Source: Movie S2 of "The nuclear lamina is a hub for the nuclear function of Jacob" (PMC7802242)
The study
The authors examine where Jacob, a protein that carries signals from synapses to the nucleus, is found within neuronal nuclei, and how NMDA receptor activity, nuclear import and nuclear export affect this. They use rat neurons, HEK293T cells and binding assays.

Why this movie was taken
It tests the role of nuclear export. A cultured rat hippocampal primary neuron expresses wild-type Jacob fused to GFP (transfected at 9 days in vitro). Leptomycin B (LMB, 0.1 nM), which inhibits the export receptor CRM1, is added during filming; the methods say 10 min after recording began. Single panel. Colours appear to code GFP intensity (probably blue low, yellow higher, red highest; no key is given). Z-stacks through the nucleus were taken, stated as every 2 min; the printed clock runs from t00` (basal) to t30` (+LMB), apparently minutes, over 11 frames, so the spacing between shown frames is unsure. No scale bar in the frames.

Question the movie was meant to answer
Does blocking CRM1 change the distribution of Jacob-GFP in the cell, and if so, where and when?

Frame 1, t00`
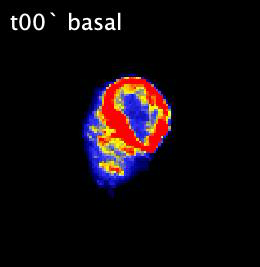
Jacob-GFP in this hippocampal neuron sits mostly around the nucleus, probably reflecting a balance between import, export and retention at the nuclear edge. From other work, Jacob is a messenger that leaves synapses and dendrites after NMDA receptor activation, and importin-α carries it through the nuclear pores to influence CREB-dependent transcription. CRM1, with RanGTP, carries proteins bearing export signals back to the cytoplasm. Leptomycin B covalently blocks CRM1's cargo-binding groove, so if Jacob uses this route, directly or with a partner, import should continue unopposed and Jacob should build up inside the nucleus.

Before the drug, the highest signal forms a nearly closed ring, most likely the nuclear rim, around an interior holding much less Jacob. The ring is thicker on the side facing the bulk of the soma, where patches of Jacob-GFP lie in the cytoplasm, perhaps on perinuclear membranes; the rest of the soma is dim. Tethering to the lamina or inner nuclear membrane could explain the ring, but so could protein on the outer envelope or adjacent endoplasmic reticulum, which this resolution cannot separate. The low interior fits efficient export or limited entry, and one still frame cannot tell these apart. The top of the intensity scale looks saturated, so further gains at the rim could go unseen.

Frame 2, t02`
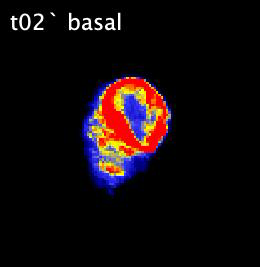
Jacob-GFP keeps its basal distribution over these two minutes, still without drug: the rim remains closed and thickest toward the soma, and the centre of the nucleus stays low. Signal rises a little in every compartment at once. The rim and the cytoplasmic patches strengthen without moving, and the low zone shrinks by roughly 30% as slightly more Jacob appears along its inner border. A gain shared by rim, interior border and cytoplasm fits slight refocusing better than protein crossing the envelope, so it sets the baseline variation against which any leptomycin B effect should be judged.

A stable pattern does not mean the molecules are still. In other hippocampal neurons, bleached Jacob-GFP at the nuclear rim recovers within seconds, so the rim pool there exchanges fast with free Jacob (PMC10368568). Here too Jacob may be exchanging at the rim, and perhaps entering and leaving the nucleus at matched rates. If export is what keeps the interior low, blocking CRM1 should let Jacob build up there.

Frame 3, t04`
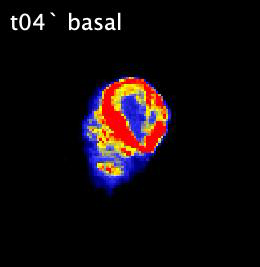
Jacob-GFP keeps its basal arrangement, concentrated at the probable nuclear rim around a poor interior, but its signal dips slightly almost everywhere at once. The rim thins and loses its strongest signal over a short stretch on the side away from the soma, the cytoplasmic patches weaken in place, and the low interior widens a little. Since no compartment visibly gains what the others lose, this does not look like Jacob moving between nucleus and cytoplasm. Mild bleaching or a small focus change is more likely, and the stepped intensity scale exaggerates it where the rim sits near a colour threshold.

The interior's slight narrowing by t02` has thus not continued, which supports treating it as baseline variation. Without drug, Jacob shows no progressive nuclear build-up, so a sustained interior rise after CRM1 block would stand out against this drift. A small low pocket near the far rim persists, possibly a nucleolus that excludes Jacob, though no marker confirms it.

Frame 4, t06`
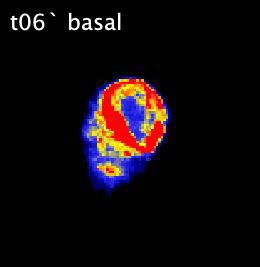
Jacob-GFP stays in its basal distribution, with the probable nuclear rim still far richer than the interior and no drug yet added. The slight decline noted at t04` continues in the weaker places: the soft stretch of rim away from the soma loses its last strongest signal, and the scattered peaks in the cytoplasm beside the nucleus thin out. The thick rim facing the soma looks unchanged, but saturation there could hide a similar loss. The interior does not fill in as these areas fade. Only its upper border strengthens a little, within the frame-to-frame variation, so gradual bleaching or focus drift still explains this better than import.

The weak stretch has recurred at the same place, next to the small low pocket, so it may be a real local difference in Jacob binding at the nuclear edge, or an edge lying slightly out of focus. Six minutes of baseline therefore show no trend toward nuclear accumulation.

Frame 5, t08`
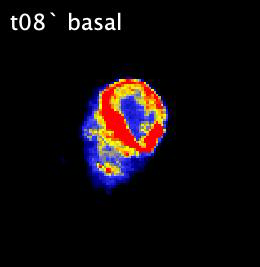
Jacob-GFP keeps its basal layout, but the slow loss of signal now reaches the whole rim as well as the interior border and the cytoplasm. The rim thins over the top and on its upper flanks, the inner border strengthened at t06` fades again, and the patches beside the nucleus weaken in place. Even the thick, soma-facing band gives way a little along its outer, cytoplasmic margin, where its strongest signal drops to an intermediate level; saturation could hide further loss in its middle. Because rim, cytoplasm and interior border fall together within a nearly constant nuclear outline, bleaching, perhaps with slight defocus, explains this better than Jacob crossing the envelope.

The small low pocket near the far rim now opens into the low interior, as the weak strip of Jacob between them drops away. That weakens my suggestion of a separate nucleolus; it may simply be part of the same Jacob-poor region.

Before CRM1 block, then, the baseline drifts downward, so a later rise inside the nucleus would run against it.

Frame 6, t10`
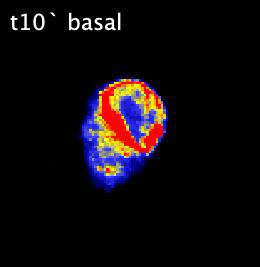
Jacob-GFP ends the baseline still concentrated at the probable nuclear rim around a poor interior, and the slow signal loss continues in the thick, soma-facing rim, which began to fade at its outer margin by t08`. That band of strongest signal narrows further, and the rim over the top and upper far side thins and breaks up. The isolated cytoplasmic patch weakens too. Cytoplasm just outside the thick rim now carries intermediate signal where the band itself used to reach, so this is the band's outer margin fading rather than Jacob spreading outward. The interior shows no matching rise, so bleaching or defocus remains likelier than import.

A weak strip of Jacob again partly separates the small pocket from the main interior, so their joining at t08` was probably fluctuation, and the nucleolus idea remains open.

The frame is still labelled basal, although leptomycin B is due at about this time. It is the closest reference for judging CRM1 block: a fading rim and cytoplasm and no sustained nuclear build-up.

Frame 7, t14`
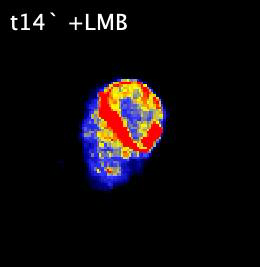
Jacob-GFP now begins to rise inside the nucleus, the first gain there that clearly exceeds the baseline variation and the direction expected if leptomycin B has blocked CRM1. The low interior lightens almost throughout and its poorest zone nearly disappears, the small pocket on its far side partly fills, and Jacob strengthens along the upper inner border. The patches beside the nucleus break up and weaken meanwhile, but at about the pace they were already fading before the drug, so their loss is not yet evidence of Jacob leaving the cytoplasm. What is new is the interior rising against that fade, which bleaching alone would not produce.

The source of the gain is unclear. Continued import with less return may contribute, but so may release from the inner side of the rim, which thins over the top and breaks in several places. The thick soma-facing rim remains saturated, so most Jacob still appears held at the nuclear edge.

The gain is modest, and drug addition may have shifted focus, so it needs to persist. The clock skips t12`, leaving the onset somewhere within these four minutes. The pocket's filling further weakens the nucleolus idea.

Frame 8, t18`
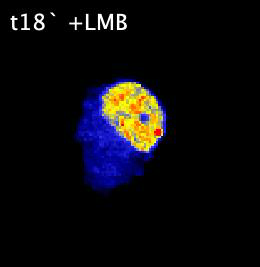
Jacob-GFP has switched within these four minutes from a ring to a filled nucleus. Intermediate-to-high signal now occupies most of the formerly poor interior, while the rim collapses to one strong spot at the far edge and the cytoplasm drops to a uniformly low level without its perinuclear patches, far faster than the baseline fade. An interior that fills as everything around it falls is not bleaching alone, and it fits CRM1 block if export had been keeping Jacob out.

The nucleus as a whole does not visibly gain Jacob, however. Averaged over its outline, rim included, displayed signal changes little or falls, and the loss from the cytoplasm does not reappear inside. Spread of rim-bound Jacob through the nucleoplasm could therefore supply the interior gain, with import adding an unknown share. In other neurons, nuclear calcium rises release Jacob from LaminB1 into the nucleoplasm (PMC10368568), so a response to drug addition could contribute without any change in export. A changed optical level could also remove rim and cytoplasm together, and t16` is missing.

The filled nucleus ends within the former thick soma-facing band, so part of that band was probably perinuclear cytoplasm or membrane rather than nuclear rim as I suggested. One compact low pocket persists near the place of the earlier small one, reviving the nucleolus idea I had weakened at t14`, though still without a marker.

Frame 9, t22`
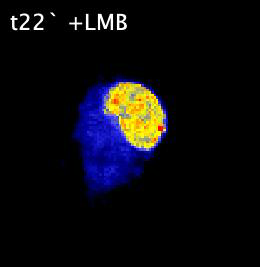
Jacob-GFP stays in the nucleus and evens out there, so the fast redistribution seen by t18` seems to have given way to a near-plateau. The nucleoplasm holds similar overall signal, with fewer strong patches and shallower gaps, while the cytoplasm stays uniformly low without a clear further drop. What is inside may be mixing or exchanging among binding sites. With CRM1 presumably blocked, little Jacob may be left outside to import.

The dim soma shows a slightly wider outline than at t18`, by about 5%, mostly along its outer flank beside the nucleus. A cytoplasm that had only lost Jacob should not look wider, so the soma has probably changed shape or is being seen at a different optical level. Persistence over four minutes argues against a passing focus jump, but this makes a lasting one harder to dismiss.

The compact low pocket has largely filled, which counts against a stable, Jacob-excluding nucleolus, unless it left the focal plane. The ring does not re-form; only the strong spot at the far edge remains, perhaps a local binding site or aggregate.

The nucleus now shows a sharp notch facing the soma, where its border was already weak at t18`. This may be an envelope infolding, or a different optical level through an irregular nucleus.

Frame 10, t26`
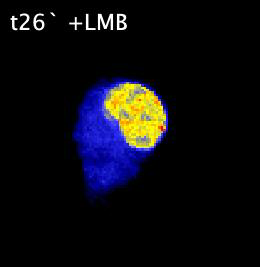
Jacob-GFP stays strongly nuclear, which supports the near-plateau proposed at t22`: the neuron still shows no return to the earlier ring or cytoplasmic patches. The strongest nucleoplasmic spots soften, so Jacob is spread more evenly overall, and the one at the far edge shrinks but keeps its place, so it is more likely a local binding site or aggregate than noise.

The cytoplasm brightens slightly and diffusely, and the dim soma outline widens a little more. Some Jacob may be leaking out through incomplete block at this low dose, or arriving from dendrites or new synthesis. Brightening and widening together also fit continued drift in optical level. Either way, the cytoplasm is no longer being depleted.

Several shallow Jacob-poor pockets stand out against the smoother nucleoplasm, close to where faint ones lay at t22`. Nucleoli or dense chromatin could exclude Jacob there, though no marker tests this. The soma-facing notch persists with a softer upper border, favouring a real nuclear contour over a one-frame artefact.

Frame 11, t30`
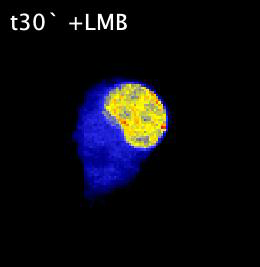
Jacob-GFP remains strongly nuclear, about 20 minutes after leptomycin B was due, so the neuron has settled into a new steady distribution with CRM1 presumably blocked. The cytoplasm stays low without clearly brightening further, giving no support to the progressive leak I considered at t26`.

Four main Jacob-poor pockets lie close to their earlier places, and much of the surrounding pattern is retained with small fluctuations. That favours real nuclear structures, perhaps nucleoli or dense chromatin, over noise, and revives the idea I doubted at t22`. The far-edge spot also persists, and a second strengthens at the soma-facing border, possibly local binding. The notch becomes shallower as intermediate signal extends along its upper side, so its sharp shape was probably partly optical.

In this cell, then, Jacob shifts from a perinuclear pattern to a nucleoplasmic one, starting by t14` and mostly complete by t18`. This fits CRM1-dependent export, direct or through a partner. It does not show that the nucleus gained Jacob overall, because the interior filled as the rim emptied. One neuron without a vehicle control cannot exclude release from the rim by drug addition or a lasting change in optical level, which the wider soma outline since t22` makes plausible.

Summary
Jacob carries signals from synapses to the nucleus. Importin-α is known from other work to bring it in, and CRM1 is the candidate route out. In this neuron, before drug (t00` to t10`), Jacob-GFP stayed concentrated in a ring around a Jacob-poor interior, with patches in the nearby cytoplasm. After a brief rise at t02`, rim and cytoplasm faded slowly, probably through bleaching or focus drift, and Jacob did not build up inside. Leptomycin B was due at about t10`. By t14` the interior rose clearly above its baseline range, while the cytoplasm kept fading at about its earlier pace. By t18` Jacob filled most of the nucleus, the ring had collapsed and the cytoplasm had dropped abruptly to a uniformly low level. From t22` to t30` this pattern held, suggesting a new steady state, although the dim soma outline widened. One reading is that Jacob shuttles continuously and that, once export is blocked, import fills the nucleoplasm. But signal over the whole nucleus, rim included, did not clearly increase, so spread from the nuclear edge could account for much of the filling. Part of the thick soma-facing band was probably perinuclear cytoplasm or membrane, since the filled nucleus ended inside it.

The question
Yes in this cell: after leptomycin B, Jacob-GFP changes from a perinuclear ring and cytoplasmic patches to a nucleoplasmic pattern. The change starts between t10` and t14`, is mostly complete by t18`, and lasts to t30`. The clearest comparison is t10` with t18` or t22`; the interior rises about twofold on the display scale while rim and cytoplasm fall, which argues against bleaching alone. The movie answers where and when for one neuron, but only partly shows that CRM1 block is the cause. There is no vehicle control, and the lost cytoplasmic signal is not recovered inside the nucleus. A lasting change in optical level remains possible, saturation hides the ring's true intensity, and missing times blur the onset. It cannot tell direct export of Jacob from export through a partner.

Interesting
1. The ring disappears as the interior fills (t10` to t18`). Edge-bound Jacob may be an export intermediate, or its retention there may need active CRM1. Alternatively, drug addition may have raised nuclear calcium, which in other hippocampal neurons releases Jacob from LaminB1 into the nucleoplasm (PMC10368568). Confidence is low to moderate, because focus could contribute. Lamin and nuclear-pore markers, a nuclear calcium indicator, unsaturated full z-stacks, a vehicle control and a Jacob mutant lacking export signals would test this.

2. Redistribution takes at most about eight minutes without deliberate synaptic stimulation. Basal shuttling may therefore be fast, with the low interior maintained by export. This is quick for so low a dose: another shuttling protein, RGS14, became mostly nuclear in hippocampal neurons only after 40 minutes in 20 nM leptomycin B (PMC7949046), though cargoes differ. Confidence is low to moderate, since movement within the nucleus or an optical shift could be equally fast. Photobleaching or photoactivating one compartment, with and without leptomycin B or NMDA receptor blockers, would measure import and export rates.

3. Jacob-poor pockets recur at similar places from t22` to t30`, and a bright spot persists at the far edge. They may mark nucleoli or dense chromatin, and a binding site or aggregate of overexpressed protein. Confidence is moderate that they are real, low for identity. Fibrillarin and DNA labels, plus staining of endogenous Jacob, would help.

